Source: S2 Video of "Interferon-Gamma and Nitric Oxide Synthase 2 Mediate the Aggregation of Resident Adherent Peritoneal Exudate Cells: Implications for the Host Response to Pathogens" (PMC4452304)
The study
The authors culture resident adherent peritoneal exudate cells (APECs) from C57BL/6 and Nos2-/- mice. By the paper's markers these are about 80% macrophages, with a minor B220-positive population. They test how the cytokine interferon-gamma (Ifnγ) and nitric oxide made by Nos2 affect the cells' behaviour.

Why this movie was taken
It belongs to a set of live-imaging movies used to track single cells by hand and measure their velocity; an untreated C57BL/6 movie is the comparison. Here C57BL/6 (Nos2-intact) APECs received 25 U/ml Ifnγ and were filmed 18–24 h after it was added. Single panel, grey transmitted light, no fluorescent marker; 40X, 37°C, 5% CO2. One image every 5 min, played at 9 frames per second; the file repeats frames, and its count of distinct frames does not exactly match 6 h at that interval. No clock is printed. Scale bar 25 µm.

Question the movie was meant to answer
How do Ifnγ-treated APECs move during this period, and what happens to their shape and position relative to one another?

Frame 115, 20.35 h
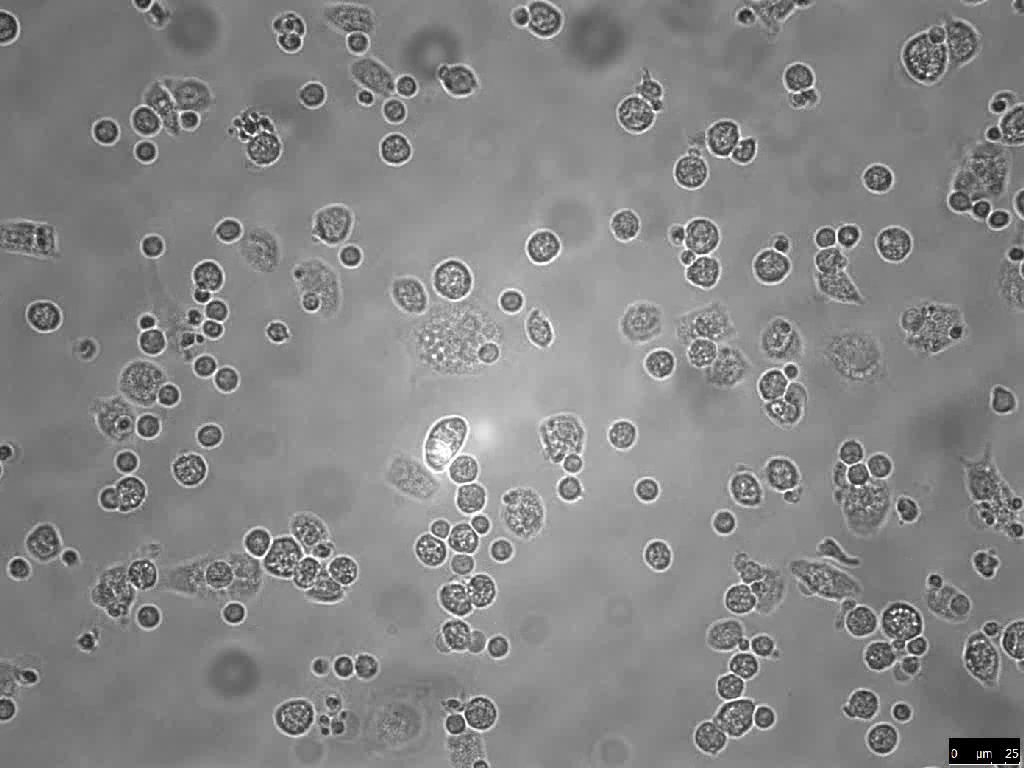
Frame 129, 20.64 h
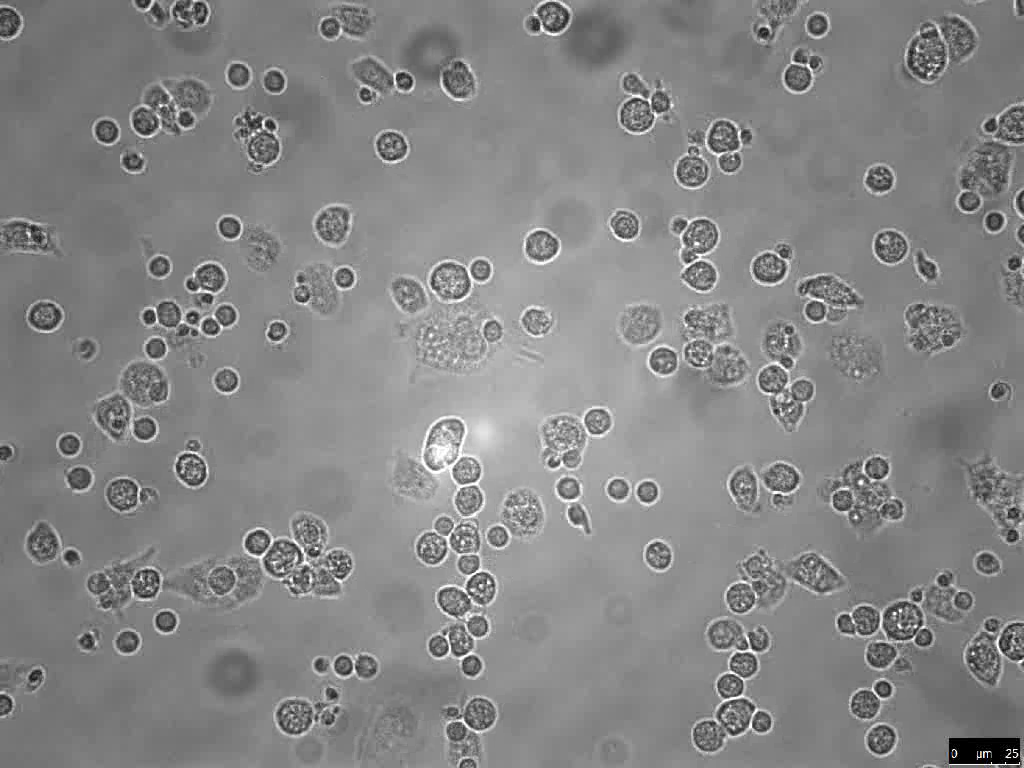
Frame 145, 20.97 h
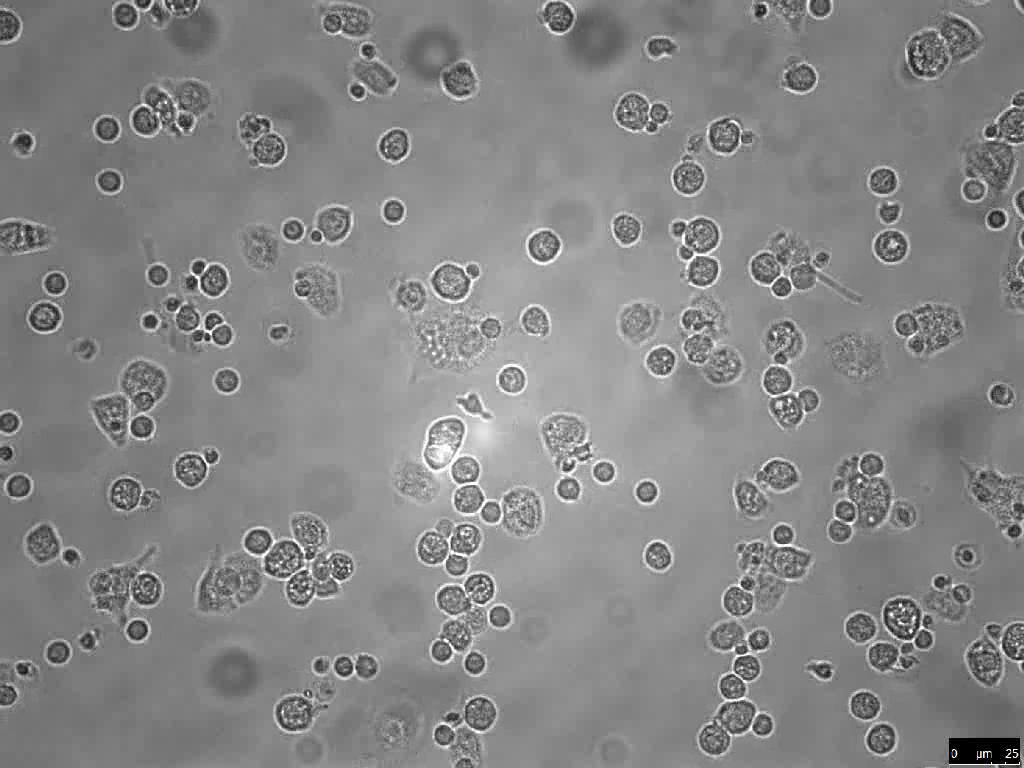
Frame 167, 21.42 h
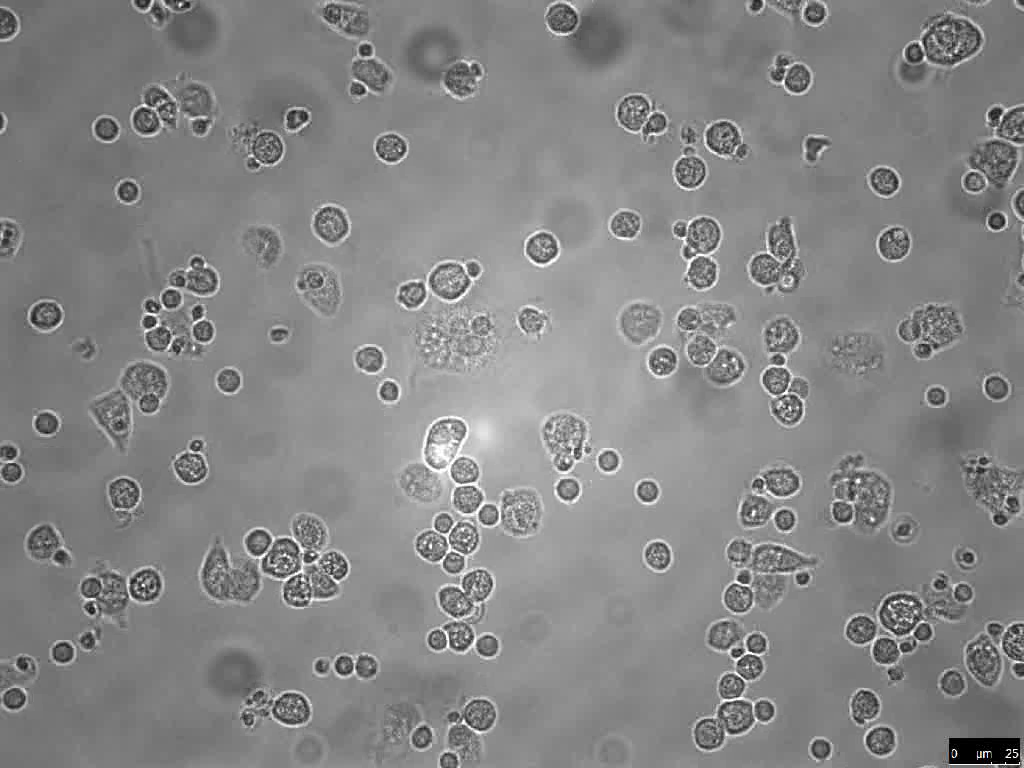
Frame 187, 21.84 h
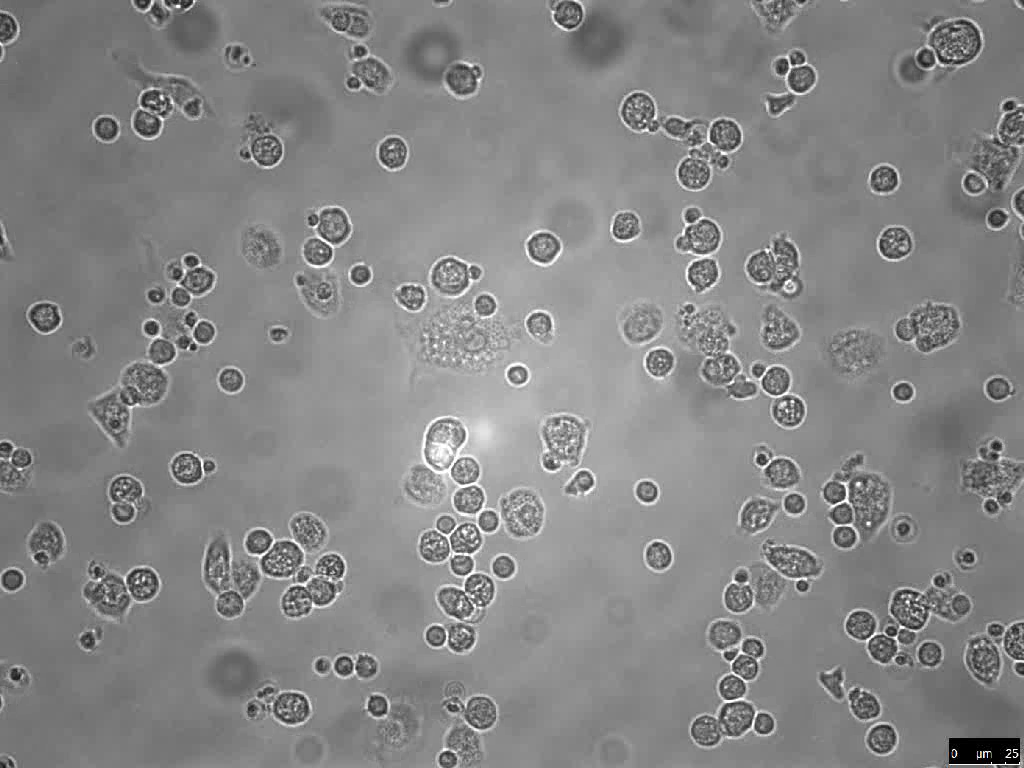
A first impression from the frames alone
Small cells may stop, deform in place, then die as a dark core in a pale halo: one repeated sequence. Seen in frames: the small angular cell near the right margin, which Note 8 read as active deformation (about 20.2-20.6 h), lies where one dark-cored body appears by 20.91 h. A second dark, irregular small cell beside the flat granular cell occupies the place of the other. The third cell became irregular and tapered from 21.69 h, then dark-cored by 22.06 h. In all three, irregular shape without travel comes before the dark core. Established: a condensed nucleus in a swollen or leaky cell can look like this. Inference: some shape change credited to motility is a pre-death phase of cortical instability lasting tens of minutes. This would matter for hand tracking, because dying cells would count as slow or non-motile cells. Three cells are few, and identity between images is not certain.

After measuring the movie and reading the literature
Small cells deform, then die
In an interferon-gamma-treated culture of mouse peritoneal cells, five small round cells that could be followed became lobed or stretched and then collapsed into lasting dark remains, as in ordinary cell death; one similar cell stayed irregular for about 21 images and survived, and one untreated control cell died in a similar way.

What fails comes first. Irregular shape does not by itself foretell death: one small cell at (995,392) was irregular and nearly in place for 21 images, longer than any dying cell, then became round and left intact. Cell B travelled while irregular, so 'without travel' is wrong for one of three. And a similar death occurs in the untreated control, so no interferon-gamma effect is shown.

What stands is the sequence in the three listed cells. In 106 distinct images, A becomes lobed at d36 and is a core in a pale halo by d48-d50; B is irregular from d36 and reaches the same state by about d50-d53; C, still for 65 images, blebs at d64 and turns into a core between d70 and d71, its dark area falling from 268 to 162 px. The change is lasting. Neighbours keep their bright rims and drift is at most 1 px, so focus is not the cause.

A wider search found two more small cells that deform and collapse, (278,332) and (437,642), though into shrunken remains without a clear halo. Three of these five re-round briefly in between. Three further blebbing cells have no readable end. So of six deforming cells with a readable end, five died and one survived; this set was found by looking for change and is not a rate. Most still cells whose tracks ended simply moved, stayed round or were obscured.

The best reading, an inference, is apoptosis-like blebbing followed by collapse and, in A-C, membrane failure. The film has no dye or lineage marker. Mode of death, B-cell identity, cause and 'cortical instability' are all untested. 'Tens of minutes' holds loosely: C took seven images, 17.5 to 35 min depending on the interval, and S4's printed clock contradicts the stated 5 min.

In S1, one cell in 30 viewed track ends blebbed and collapsed. S3 and S4 gave none, but the detector missed known cases.

The paper plots flat viable-cell counts (Fig 4G), considers death unlikely to explain its findings, and tracks at least 25 cells by hand. A handful of small-cell deaths does not contradict those counts. Whether any dying cell was tracked is unknown, since Fig D in S1 File could not be viewed. Blebbing then secondary necrosis in lymphoid cells is established, and lymphocyte size and speed have been linked to fate. This is an ordinary, well-seen example, with a small caution for hand tracking.

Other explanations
1. Different cells swap places: against for A and C, continuous through each image; slightly open for B. 0.05.
2. Focus, contrast or drift: against, neighbours keep bright rims and drift is at most 1 px. 0.02.
3. Another form of lytic death (NO-related necrosis, pyroptosis, necroptosis): blebbing with a lead of 7-15 images favours apoptosis; not excluded without dyes. 0.15.
4. Cause other than Ifnγ (lymphocytes declining in culture, light damage): favoured by the S1 death, but one event gives no rate. About 0.6 as cause.
5. Living motile shape change: true of the surviving cell (995,392) and of crawling cells, so irregular shape alone is not a death sign; rejected for A-C by their permanent end.

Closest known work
Nearest, PMC6288192 (opened in passages): time-lapse DIC of Jurkat T and THP-1 cells, dynamic blebbing over 4 h after induction, and discussion of progress to secondary necrosis. Same kind of sequence; differs in induced death, cell lines, dyes by flow cytometry.
PMC3880260 (opened in passages): 675 tracked B lymphocytes, area predicts death or division, speed grouped by fate, and states that shape change was not considered in measured motility. Differs: no macrophages, no blebbing phase.
PMC10563152 (opened in passages): label-free apoptosis onset at 5 min per frame in nanowells.
PMC9047449 (opened in passages): label-free apoptosis versus necrosis.
PMC12401683, PMC4490561 (search text only): apoptotic disassembly and secondary necrosis.
Left as new: only that such deaths occur, unremarked, among small cells in this film.

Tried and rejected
Dark-core template census: recovers A, B, C but also picks up round cells and flat compression patches, so counts between movies were dropped. Inverted template for S1, S3, S4: no positive control. Detector of lasting object change: found (278,332), missed A and C; the S1 and S4 hits viewed were moving or spreading cells; it also did not report the S1 death later found by eye. Forward look at ends of long still tracks in the main movie (16 in a check, 30 in a check, some overlapping the same cells): most cells moved, stayed round, or were hidden by neighbours, so deformation then death is a minority outcome of stillness; no rate claimed. S1: 30 of 48 ended tracks viewed, 1 clear death. Not run: death dyes, B220, caspase; published tracks unavailable, so bias in Fig 8F untested.

